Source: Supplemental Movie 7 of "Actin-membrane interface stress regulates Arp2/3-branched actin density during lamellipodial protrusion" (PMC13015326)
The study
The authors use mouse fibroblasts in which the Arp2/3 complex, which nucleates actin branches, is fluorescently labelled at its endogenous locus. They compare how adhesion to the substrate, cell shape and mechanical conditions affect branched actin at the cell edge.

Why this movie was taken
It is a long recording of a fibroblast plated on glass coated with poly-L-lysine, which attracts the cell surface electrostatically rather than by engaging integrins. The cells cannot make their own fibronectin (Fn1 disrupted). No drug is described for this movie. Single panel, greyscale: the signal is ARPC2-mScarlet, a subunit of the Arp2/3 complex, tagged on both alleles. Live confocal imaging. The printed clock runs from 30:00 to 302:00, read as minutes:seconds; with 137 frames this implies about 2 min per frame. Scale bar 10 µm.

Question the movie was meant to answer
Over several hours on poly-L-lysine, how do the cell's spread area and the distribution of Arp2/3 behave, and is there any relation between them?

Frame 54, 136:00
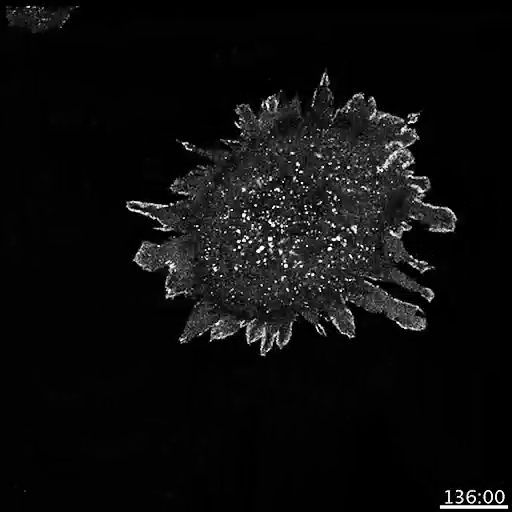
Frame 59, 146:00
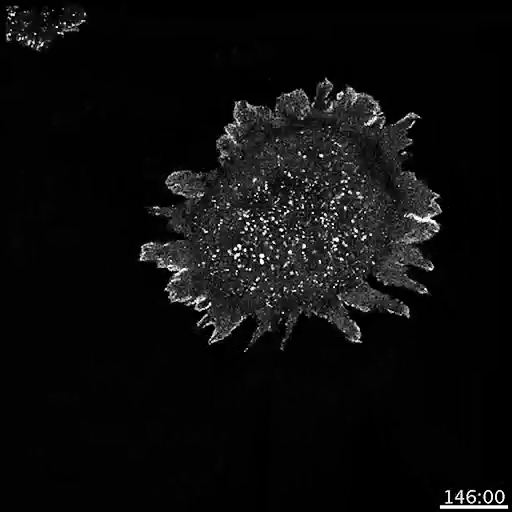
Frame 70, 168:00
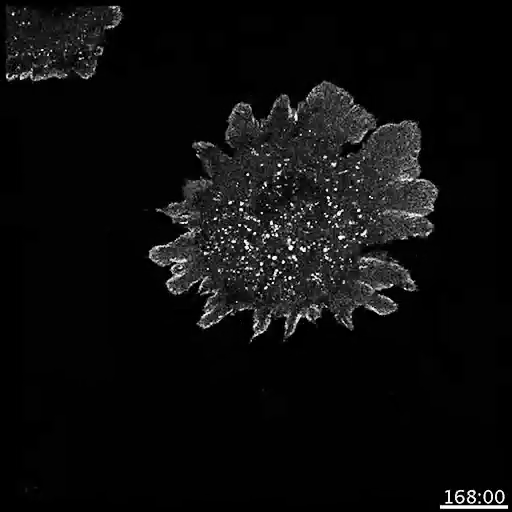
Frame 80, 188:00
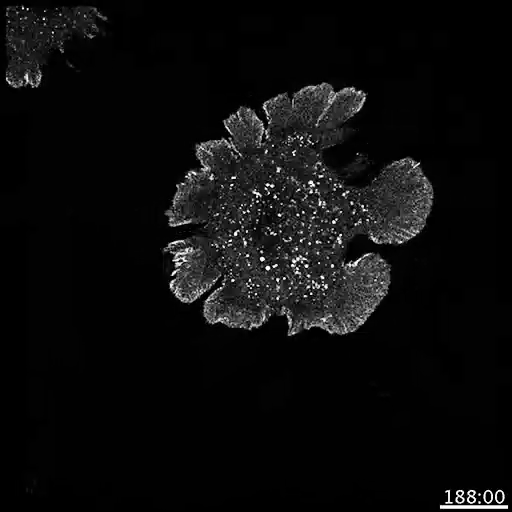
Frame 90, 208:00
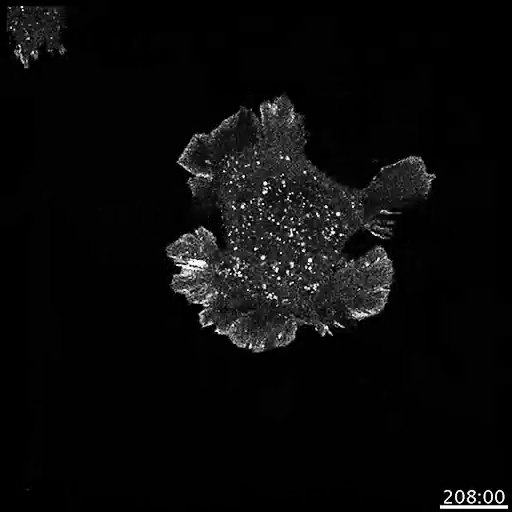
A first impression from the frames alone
Protrusions coarsen from about twenty petals to one front and a tail. Frames: the edge carries roughly twenty narrow fingers or petals at 136-162 min, about a dozen broader lobes at 184-200, about six large lobes at 226-246, and one crescent with a tail by 294. The fall in number is fairly orderly over about 2.5 h and proceeds both by merging of neighbours (176-184) and by loss of losers (right and left lobes, 262-298). The front splits again at 302. Established: competition for limited Rac/WAVE/Arp2/3 or membrane tension can produce winner-take-all polarity. Inference: polarity here may emerge by slow coarsening of many local protrusion units, rather than by one symmetry-breaking event, on a surface meant to give little integrin cue.

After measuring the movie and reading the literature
One cell's many protrusions become one front
In one fibroblast on a sticky, non-integrin coating, about nineteen finger-like protrusions fused or were pulled in one after another over two and a half hours while the cell shrank, leaving one broad front and a tail; the movie gives no sign that losing one protrusion fed the growth of the front.

What cannot be shown comes first. The movie carries only ARPC2, so no test of Rac, myosin, adhesion or tension is possible, and the tests of exchange between lobes that could be run came out against competition. The claim rests on one cell.

In that cell the coarsening is real. Edge-tip counts fall from 18.7 at 136-164 min to 10.8 at 184-200, 8.0 at 226-248 and 4.8 at 274-290, then rise to 6.0 as the front splits. Three thresholds and four prominences agree, and mean spacing grows from 7.8 to 26 µm while the hull perimeter shrinks 11%. By eye the end is a crescent, a tail and a side lobe lost at 294-298 min.

The first reader missed the earlier half. The count climbs from about 5 to 19 by 150 min, mostly around and after the area peak at 88 min, so most petals are made during retraction. They then go by two routes: neighbours fuse, most clearly at 168-184 min, and extensions that have hardly moved fail. Of 22 ending tracks of at least 30 min, 16 moved under 5 µm; 42 of 46 receding edge directions lost half their extent within 6 min. After 164 min there were 34 losses and 18 births, but the share ending by fusion ranges from 17 to 27 of 34 with the cut-off, so no ratio is claimed.

Competition is not supported. Front growth is uncorrelated with losses elsewhere and no greater around the nine testable large losses than in random windows (23 vs 26.5 µm², p = 0.68). Two facts lean the other way: summed rim Arp2/3 stays nearly flat until 272 min, and the front becomes brighter than other edges. Constant density over a constant rim area explains the first. Contraction against patchy anchorage is simpler but equally untested, and independent turnover with too few births is not excluded.

Generality is poor. None of 4 other whole-cell movies shows the fall, though all are short and start with fewer lobes, and a second long PLL cell keeps its fingers at 240 min. Coarsening is therefore not the rule on this coating.

The authors use the movie for transient spreading and Arp2/3 enrichment at maximum spread, and print stills of this cell without counting lobes. The nearest opened study follows fibroblast polarisation on fibronectin; slow resolution of many fronts to one is established in theory. What is left is a measured single-cell example of a known kind.

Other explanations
1. Competition for a limiting Rac/WAVE/Arp2/3 pool (about 12%). The direct tests came out against it. Front area vs other area, rates at 2-16 min lags: r = -0.05 to -0.08; from 204 min on, r = +0.04 to +0.22, none significant. Front growth around the nine largest losses that could be tested averaged 23 µm² against 26.5 for random windows, p = 0.68. For it: summed rim Arp2/3 is nearly flat from 136 to 272 min (29.1k to 27.8k) while lobes fall threefold, then drops to 23.3k; the front rim becomes brighter than the rest (72 vs 54; early 54 vs 56); rim intensities are weakly anticorrelated at 16 min (r = -0.33, overlapping windows, other lags not significant). Flat total with constant rim density (55-60) and area is equally expected without a pool. Fixed sectors plus about 11 µm of cell movement bias apparent exchange. Rac and WAVE were not imaged.
2. Long-range inhibition by membrane tension (about 10%): not tested; no tension reporter.
3. Independent turnover with too few births (about 15%): 18 births vs 34 losses; the absence of coupling above fits this too, and it is not separable from the best explanation in one cell.
4. Artefact (under 3%): three thresholds agree, mean cell signal does not fall (51 to 55), lobes visible by eye.

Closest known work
Nearest opened: PMC7463699 (read around search terms), fibroblasts spreading on fibronectin acquire one front and a rear, rear usually first; FAK loss gives two opposed protrusions. Same: polarity after spreading. Left as new: a counted fall from about nineteen Arp2/3-labelled lobes to one front on PLL, in one cell.
PMC13015326 (source, opened): same cell; shrinkage and loss of edge Arp2/3, not lobe number.
PMC5916526 (opened): Rho-GTPase models in which peaks resolve to one by competition or merging, sometimes very slowly. Same pattern, theory only, and needs exchange I did not detect.
PMC8116050 (opened): yeast polarity sites compete, coexist or rarely equalise.
PMC10265991 (opened): model vesicle with crescent or two-arc shapes; multiple competing lamellipodia noted. Similar end shapes.
PMC7407199 (opened): Nckap1-null MEFs with several pseudopods, one dominates; controls spread on PLL.
PMC10150694 (listing only): two competing fronts in neutrophils.
Search was limited to open-licence titles and abstracts.

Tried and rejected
Shrinking perimeter as the cause: spacing triples with hull perimeter down 11%. Area alone setting lobe number: rejected. Threshold or prominence artefact: rejected. Losses triggering front growth: tested three ways, not found. A fixed merger:retraction ratio: withdrawn, since it moves from 17:17 to 27:7 with the cut-off. Corner neighbour as a replicate: cut by the frame and nearly out of view at 224-238 min. A coarsening law: not claimed; one cell, and no model comparison was made (straight-line slope -5.4 lobes per hour). One script failed on a missing import and was rerun.

